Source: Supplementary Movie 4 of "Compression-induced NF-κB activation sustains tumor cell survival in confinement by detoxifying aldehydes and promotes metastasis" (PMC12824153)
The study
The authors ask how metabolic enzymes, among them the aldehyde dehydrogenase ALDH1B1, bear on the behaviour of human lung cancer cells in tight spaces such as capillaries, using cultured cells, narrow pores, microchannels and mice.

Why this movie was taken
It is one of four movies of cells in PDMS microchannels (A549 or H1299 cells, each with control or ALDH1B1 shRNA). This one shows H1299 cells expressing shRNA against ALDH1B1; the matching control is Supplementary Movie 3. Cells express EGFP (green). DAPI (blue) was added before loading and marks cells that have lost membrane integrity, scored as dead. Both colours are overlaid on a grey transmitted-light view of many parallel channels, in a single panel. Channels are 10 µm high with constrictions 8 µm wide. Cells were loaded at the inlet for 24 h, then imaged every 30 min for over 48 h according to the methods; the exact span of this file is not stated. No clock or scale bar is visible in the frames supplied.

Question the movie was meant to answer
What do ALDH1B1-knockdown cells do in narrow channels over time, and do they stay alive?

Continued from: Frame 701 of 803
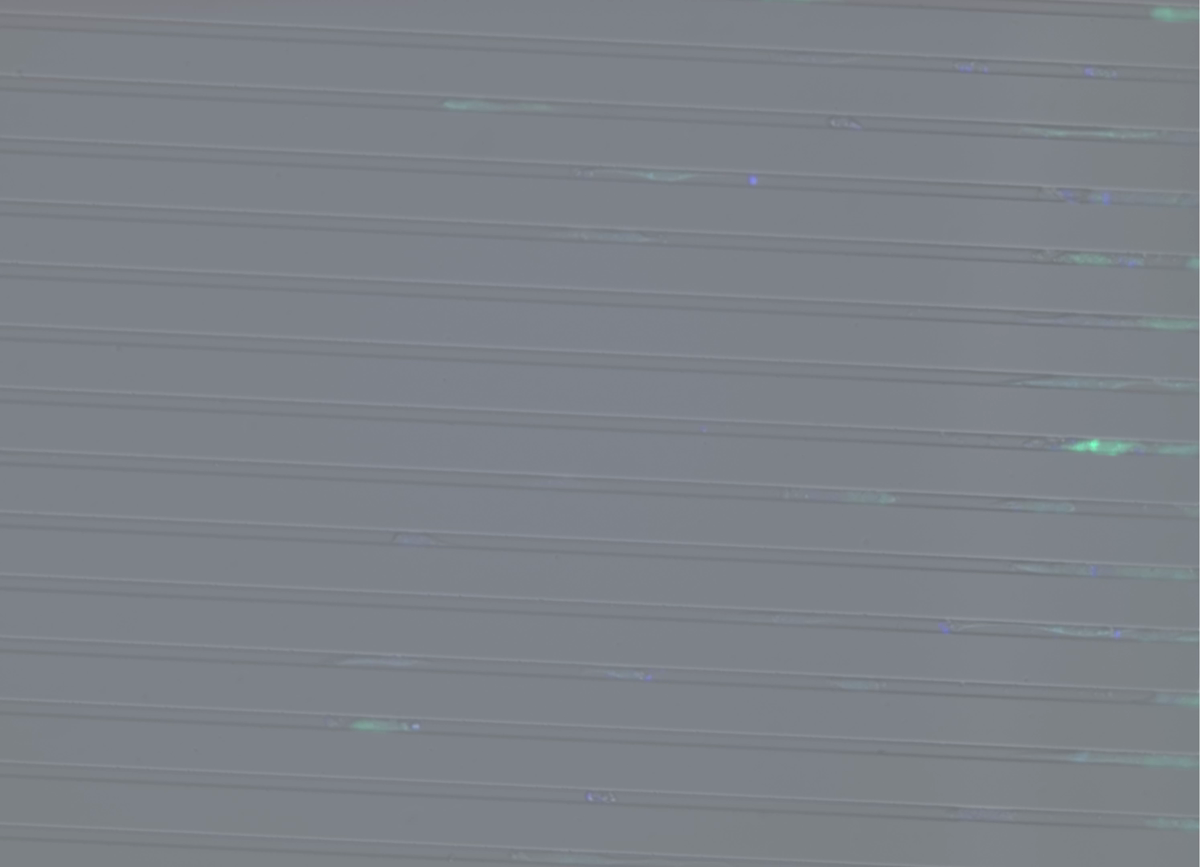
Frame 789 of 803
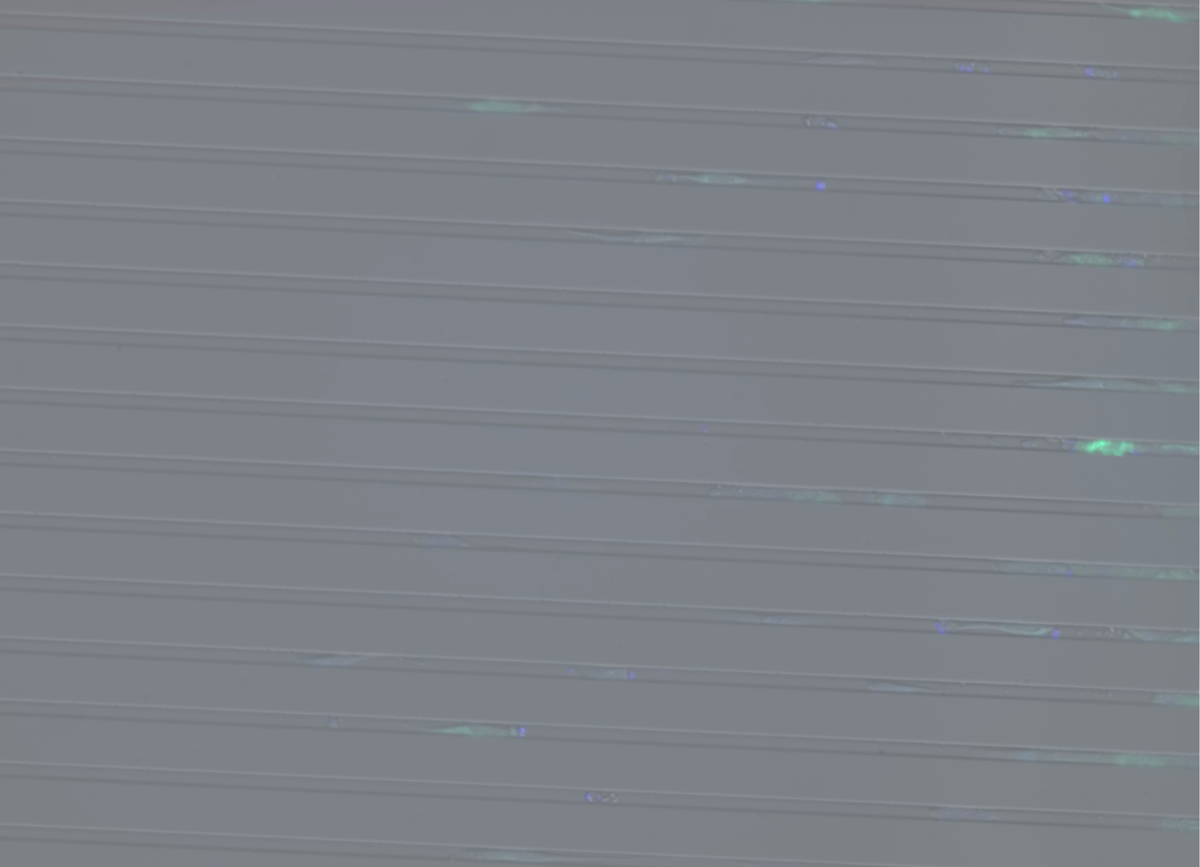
Migration among the surviving knockdown cells is strongly bidirectional. One EGFP follower runs forward until it nearly reaches the cell pushing granular remnants. Near the entrance another cell, whose thin front already reaches a stationary corpse, pulls its body and rear forward in a late surge and brings DAPI-positive material with its rear. Meanwhile the scout carrying the rounded remnant backs toward the entrance by more than a cell length, still joined to its brighter DAPI spots. Dragging it forward and then back strengthens the case for adhesion or partial engulfment. The shuttling DAPI fragment also resumes retreating behind its scout, with a faint tail in the gap, so a tether fits best. Neighbouring channels move oppositely, which argues against device-wide flow.

The brightest strand rounds into a lumpy body, with weak DAPI in the remnants ahead of it. Its strong EGFP argues against lysis but does not prove it is healthy: the EGFP body in the DAPI-bearing file has kept its signal, unchanged in shape, for about 40 images.

Clear new deaths are few. An older bleb-like remnant gains a little DAPI and shifts forward ahead of an advancing cell, a corpse inside a crowded file breaks into smaller DAPI-bearing granules, and a dim cell near the entrance withdraws its front late without DAPI.

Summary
H1299 cells lacking ALDH1B1 still polarise and crawl through narrow channels, probably by actin protrusion and myosin contraction, while many die along the way. The 803 frames hold only 64 distinct images, so 100 frames is 8 images, about 4 h at the stated 30 min spacing; the file then spans about 32 h rather than 48 h, unless images were taken less often.

At frame 1 most cells sit near the presumed inlet, with little DAPI but a few cells already blebbed. By frame 201 elongated scouts have entered the empty stretches, and three channels near the entrance hold DAPI-positive cells. By frame 301 death has reached the scouts, and one compact cell loses EGFP as DAPI appears, as expected of membrane rupture. Between frames 401 and 601 survivors keep advancing, some pushing or passing dead remnants. By frames 701 to 789 cells move in both directions, and bodies that collapsed earlier gain DAPI. Death is patchy and gradual rather than one wave. ALDH1B1 is a mitochondrial enzyme linked to clearing lipid-peroxidation aldehydes, and limiting it sensitises other cancer cells to ferroptosis [PMC9588786], so aldehyde stress is a plausible cause, but the movie does not measure it.

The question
The knockdown cells enter, elongate and migrate, and a subset keeps moving to the end, while others collapse, fragment and take up DAPI. Condensed DAPI-positive objects rise from 2 at frame 1 to about 19 at frame 789, and 10 of the 13 fully visible channels then contain some. Counted the same way, the control in Supplementary Movie 3 has none or one until about frame 630 and 4 to 6 near the end, although its channels are far more filled with EGFP-positive cells. Its cells also move on as broad files that fill the channel width. This fits better survival with ALDH1B1, but it is one movie of each, loading differs, and one corpse can yield several specks, so no death fraction follows. Moving control cells also show faint diffuse nuclear DAPI, so weak staining alone is not death. An unconfined knockdown culture and an ALDH1B1 rescue would still be needed to tie the deaths to confinement and to the enzyme.

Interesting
First, in two channels an EGFP scout meets a dying neighbour and ends up with its DAPI-bearing remnant at the rear (by frames 265 and 601). The remnant then moves forward and back with the scout, once with a thin tail between them. Attachment is fairly certain; whether it involves partial engulfment is not. Confocal imaging with a membrane marker and a pH-sensitive corpse label would test it.

Second, collapse precedes clear DAPI by very different times: a few images in one cell, about 7 in another, and about 45 in a cell that collapsed by frame 77 and stained at frame 639. One body even stays unchanged with EGFP and without DAPI from about frame 277 to the end, and is probably dead. DAPI therefore undercounts early death, and EGFP does not certify life. A caspase-3/7 reporter, annexin V and caspase or ferroptosis inhibitors would test the route.

Third, the brightest strand repeatedly extends and withdraws its front while keeping EGFP, then rounds up. The cycling is clear, but its cause is a guess: unstable adhesion, excess contraction or energy shortage. Actin and myosin reporters, ROCK inhibition, an ATP sensor and ALDH1B1 rescue would separate these.

